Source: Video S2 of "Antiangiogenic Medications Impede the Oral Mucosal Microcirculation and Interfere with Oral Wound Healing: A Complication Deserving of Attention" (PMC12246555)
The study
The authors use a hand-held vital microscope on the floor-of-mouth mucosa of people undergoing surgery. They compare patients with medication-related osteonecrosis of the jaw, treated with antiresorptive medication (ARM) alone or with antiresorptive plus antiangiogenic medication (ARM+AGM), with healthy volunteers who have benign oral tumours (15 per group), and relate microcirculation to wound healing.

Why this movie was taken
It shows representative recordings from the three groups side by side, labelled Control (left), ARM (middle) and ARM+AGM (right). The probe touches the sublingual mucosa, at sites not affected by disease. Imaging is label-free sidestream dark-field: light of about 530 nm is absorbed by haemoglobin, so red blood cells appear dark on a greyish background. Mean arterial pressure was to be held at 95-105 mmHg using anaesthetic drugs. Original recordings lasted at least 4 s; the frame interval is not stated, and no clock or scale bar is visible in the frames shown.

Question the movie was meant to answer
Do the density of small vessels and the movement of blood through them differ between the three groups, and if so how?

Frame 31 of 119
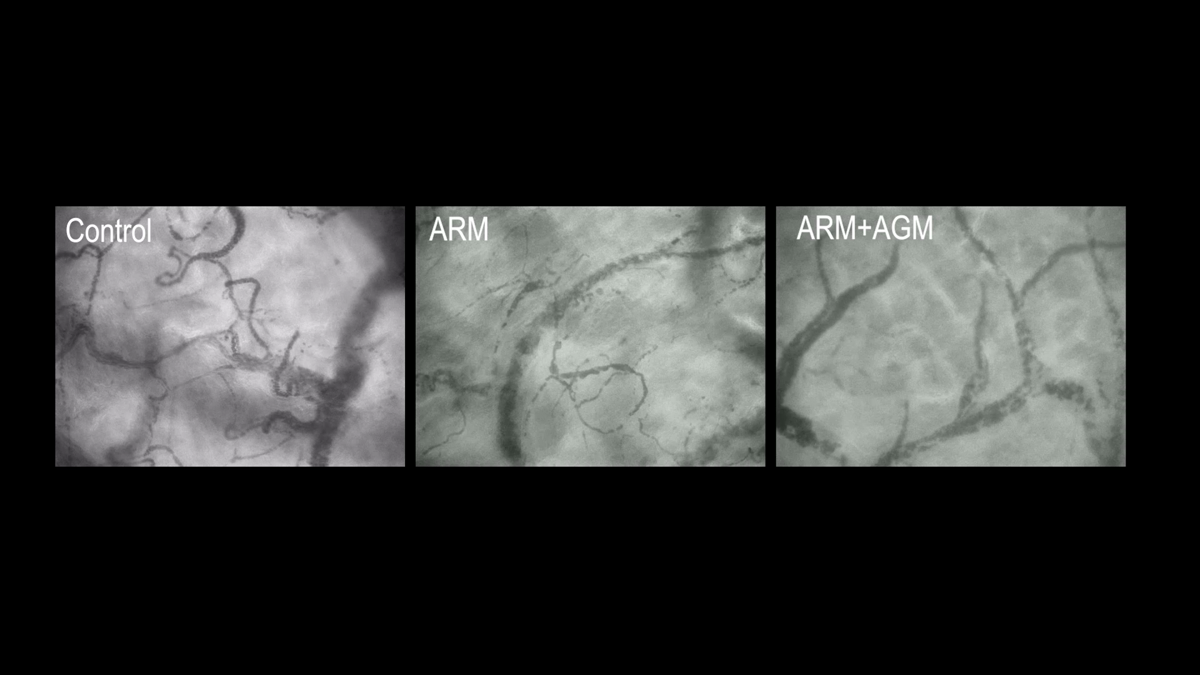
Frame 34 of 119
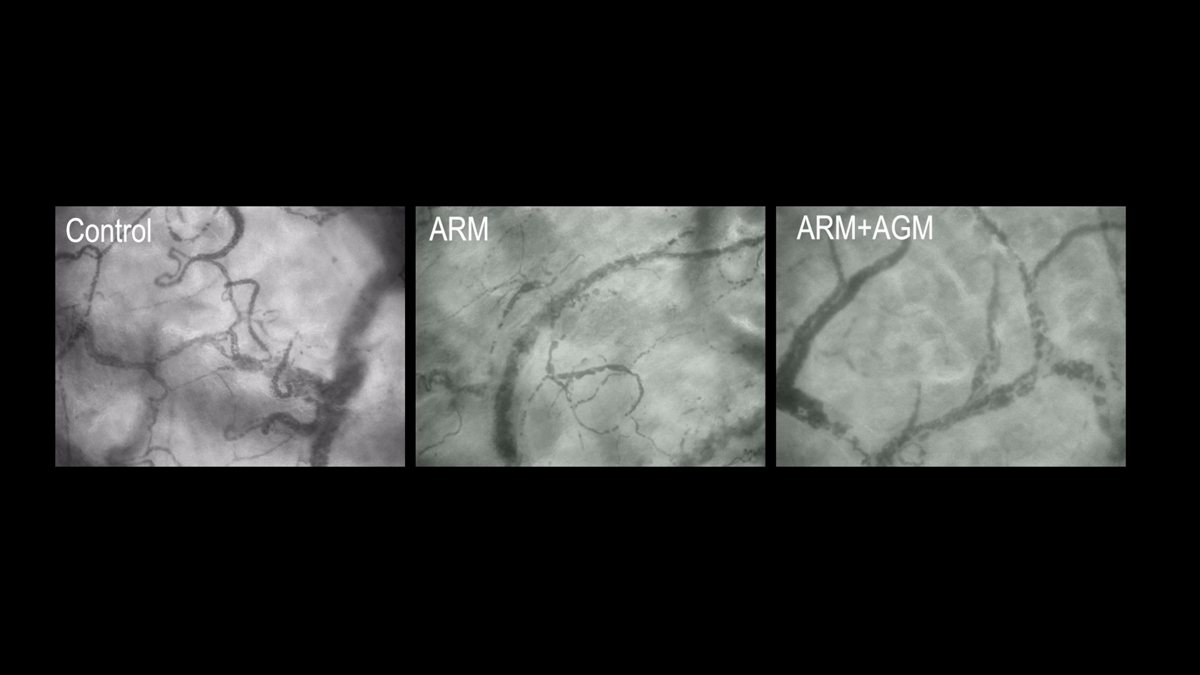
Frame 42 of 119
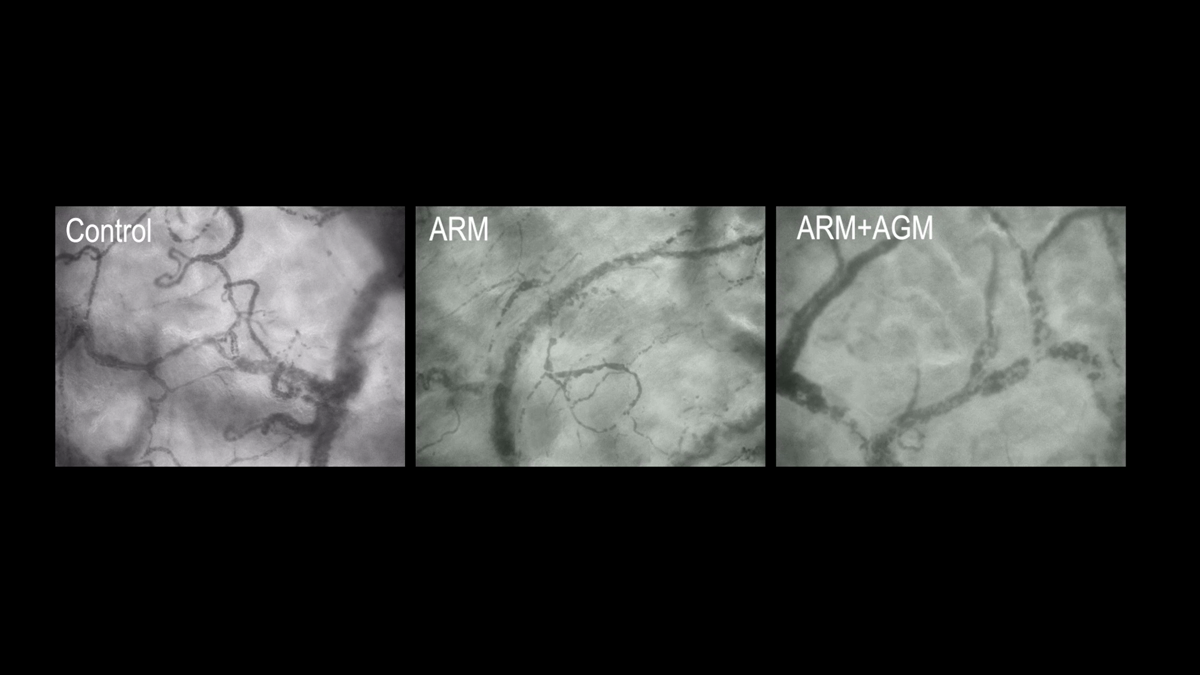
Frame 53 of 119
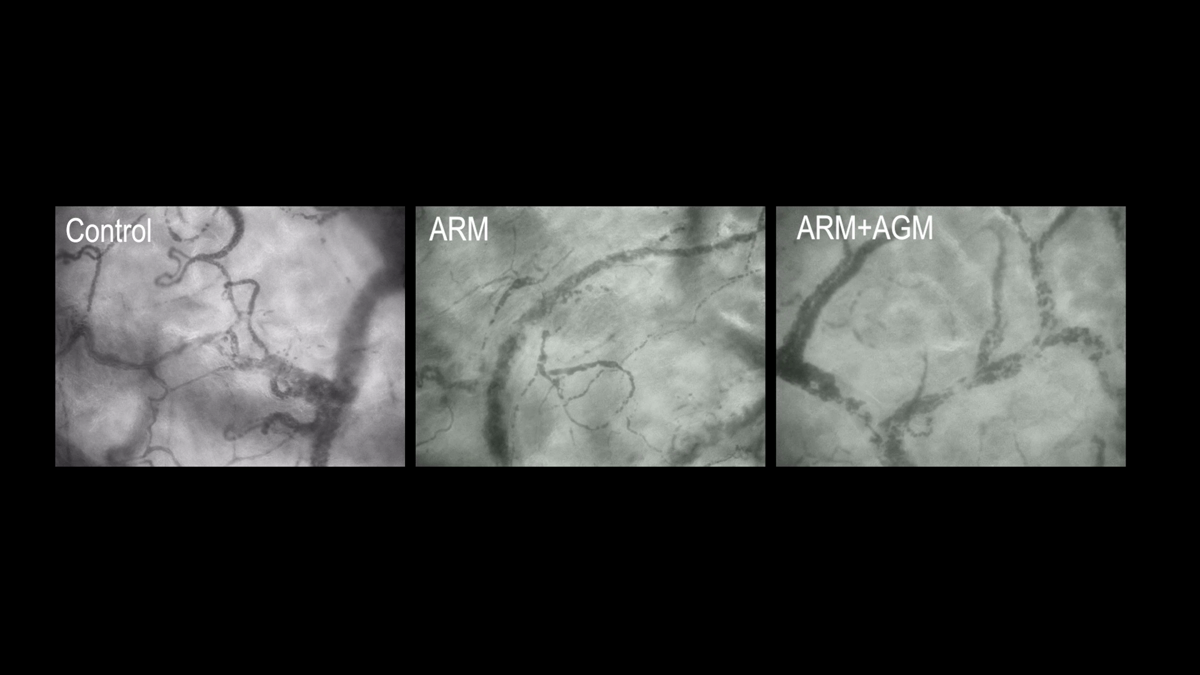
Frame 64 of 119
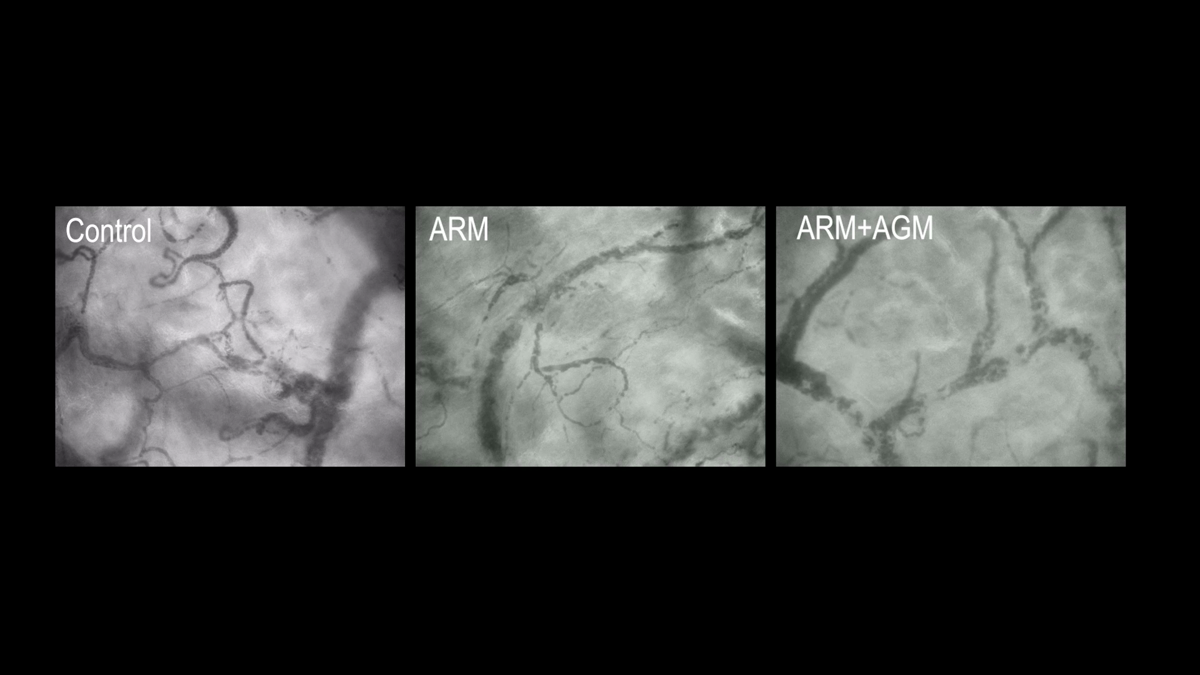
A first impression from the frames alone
The parked aggregate may sit at a pressure-balanced stagnation point between two draining vessels, not behind a blockage. Seen: the aggregate and its trailing clumps keep the same arrangement for most of the movie. They lie in a segment that appears to connect the wide vessel at one end with the trunk junction at the other, while trunk cells pass that far end. Inference: if both neighbours are drains at similar pressure, the cross-connection has almost no driving gradient and red cells settle and aggregate there without a clot, drug-damaged wall or blocked outlet. The notes consider low pressure, blockage and adhesion, but not a balanced bridge. This would make the most striking stasis a result of network geometry and perhaps harmless.

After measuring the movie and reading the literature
"Parked" blood clump moves in stops and starts
A clump of red blood cells that looked stuck in one patient's mouth vessel sits still most of the time but jumps forward three times, so its outlet is not fully blocked and it is not held at a fixed stagnation point.

Limits first. This is one vessel in one recording, with no clock, no pressure record and the left part of the network out of view. The test that would decide the idea, watching where the wide vessel drains beyond the left edge, cannot be run.

The first reader saw a red-cell clump parked in a vessel between a wide vessel and the trunk junction, and proposed a stagnation point between two balanced drains. The clump is real and keeps a recognisable pattern for most of the movie. It also really rests: in three intervals its creep is at most about 0.05-0.06 px/frame.

But it does not stay parked. Probe drift of tens of pixels hides the motion by eye. After stabilisation it moves forward in 3 of 3 steps, against 4 of 4 local references: about 6.5, 3.5 and 3.6 px. In all, the ring moves 12.8 px and its trailing clump 16.6 px, so the chain stretches. The wide vessel's wall hardly moves. One step overlaps a probe jump; two do not. No reversal above 1 px was found in frames 22-44. A complete blockage, firm wall attachment and a strictly balanced column all fit poorly.

Two of my earlier supporting points weakened on re-testing. The wide vessel and clump advance equally only in frames 45-73. In frames 22-44 the wide vessel moves 8.6 px while the clump does not advance. Some blood may therefore leave past the left edge, where a dark lumen crosses the frame and where the authors draw a branch. And the clump's steps correlate with trunk surges (r = 0.80), but also with nearly still vessels (r = 0.50-0.57) and not with the right arm (0.10), so a specific drive from the trunk is not shown.

What remains is stop-and-go venous flow with a weak, net forward drive. That it is a poorly driven side connection is possible and keeps the geometric half of the proposal; the 'two drains in balance' half is untested at one end and contradicted in its strict form. Low-shear aggregation, probe pressure, intermittent sticking and drug effect are not separated.

Elsewhere, one Y-shaped venule in Video S3 is almost still in 3 of 3 arms beside a moving column. It is a different geometry, and only some panels were readable.

The source traces this bridge as perfused and scores intermittent flow as a class. Aggregation in slow venules is known (PMC4605724). Only the tracked motion of this one clump is new, and it is ordinary.

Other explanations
1. Balanced bridge, as proposed. Strict form (no net drive, fixed column): about 5%; 3 of 3 steps forward and no reversal above 1 px speak against it. Weak-gradient form (the wide vessel drains mainly off the left edge and the bridge is a poorly driven side connection): about 35%. It overlaps with the best explanation. For: three rest phases, feeder movement without ring movement, lumen leaving the frame. Needed test: the field beyond the left edge and flow direction there; it cannot be run.

2. Complete blockage or thrombus at the outlet: about 5%. Against: 3 of 3 forward steps. A partial or yielding obstruction: about 15%; stop-and-go motion is compatible with it.

3. Wall adhesion: firm adhesion about 3%, because the ring moves while the wall stays. Intermittent sticking: about 10%, not excluded.

4. Probe pressure slowing venous flow, as a contributor: about 35%. All measured vessels in the panel are slow; no pressure trace exists. Movement and pressure artefacts are recognised for this technique (PMC6629784).

5. Registration or depth parallax producing the steps: about 5%. Four references agree on all three steps, but all are local two-dimensional landmarks.
Percentages for contributors overlap and do not sum to 100.

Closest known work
Nearest opened: PMC4605724 (passages). Rat cremaster venules: induced red-cell aggregation reduces venular flow most at low pressure and low shear; venules favour aggregates. Same: slow, aggregated venular flow. Differs: induced aggregation, rat, speckle imaging, no tracked aggregate in a connecting vessel.

PMC5355999 (passages): aggregates in a microfluidic T-junction, reversible under shear. Differs: diverging channel in vitro.

PMC6629784 (passages): movement and pressure artefacts in handheld vital microscopy.

PMC12246555 (source, passages and figures): same field traced as perfused; intermittent flow is an MFI class.

Not opened, abstract only: PMC2915944 (pressure artefacts in SDF), PMC9410298 (sublingual red-cell velocity and modelled pressure).

Left as new: only the tracked stop-and-go movement of this one aggregate. Six searches found no direct account of a balanced, clot-free stalled bridge in sublingual venules; that is a limited search.

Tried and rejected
Sequential registration alone differed by about 1-4 px from direct long-range matches; replaced by mosaic registration and local references. Block-matching maps did not separate flow from vessel outline. Kymographs separated rest from motion in S3 ARM+AGM Low, but fast vessels were unreadable (Control side venule NCC 0.77; ARM+AGM High NCC 0.71). Rejected after checking: 'ring is the front of the wide vessel's column', because the match holds only for frames 45-73; and 'steps are driven specifically by the trunk', because nearly still vessels correlate too.

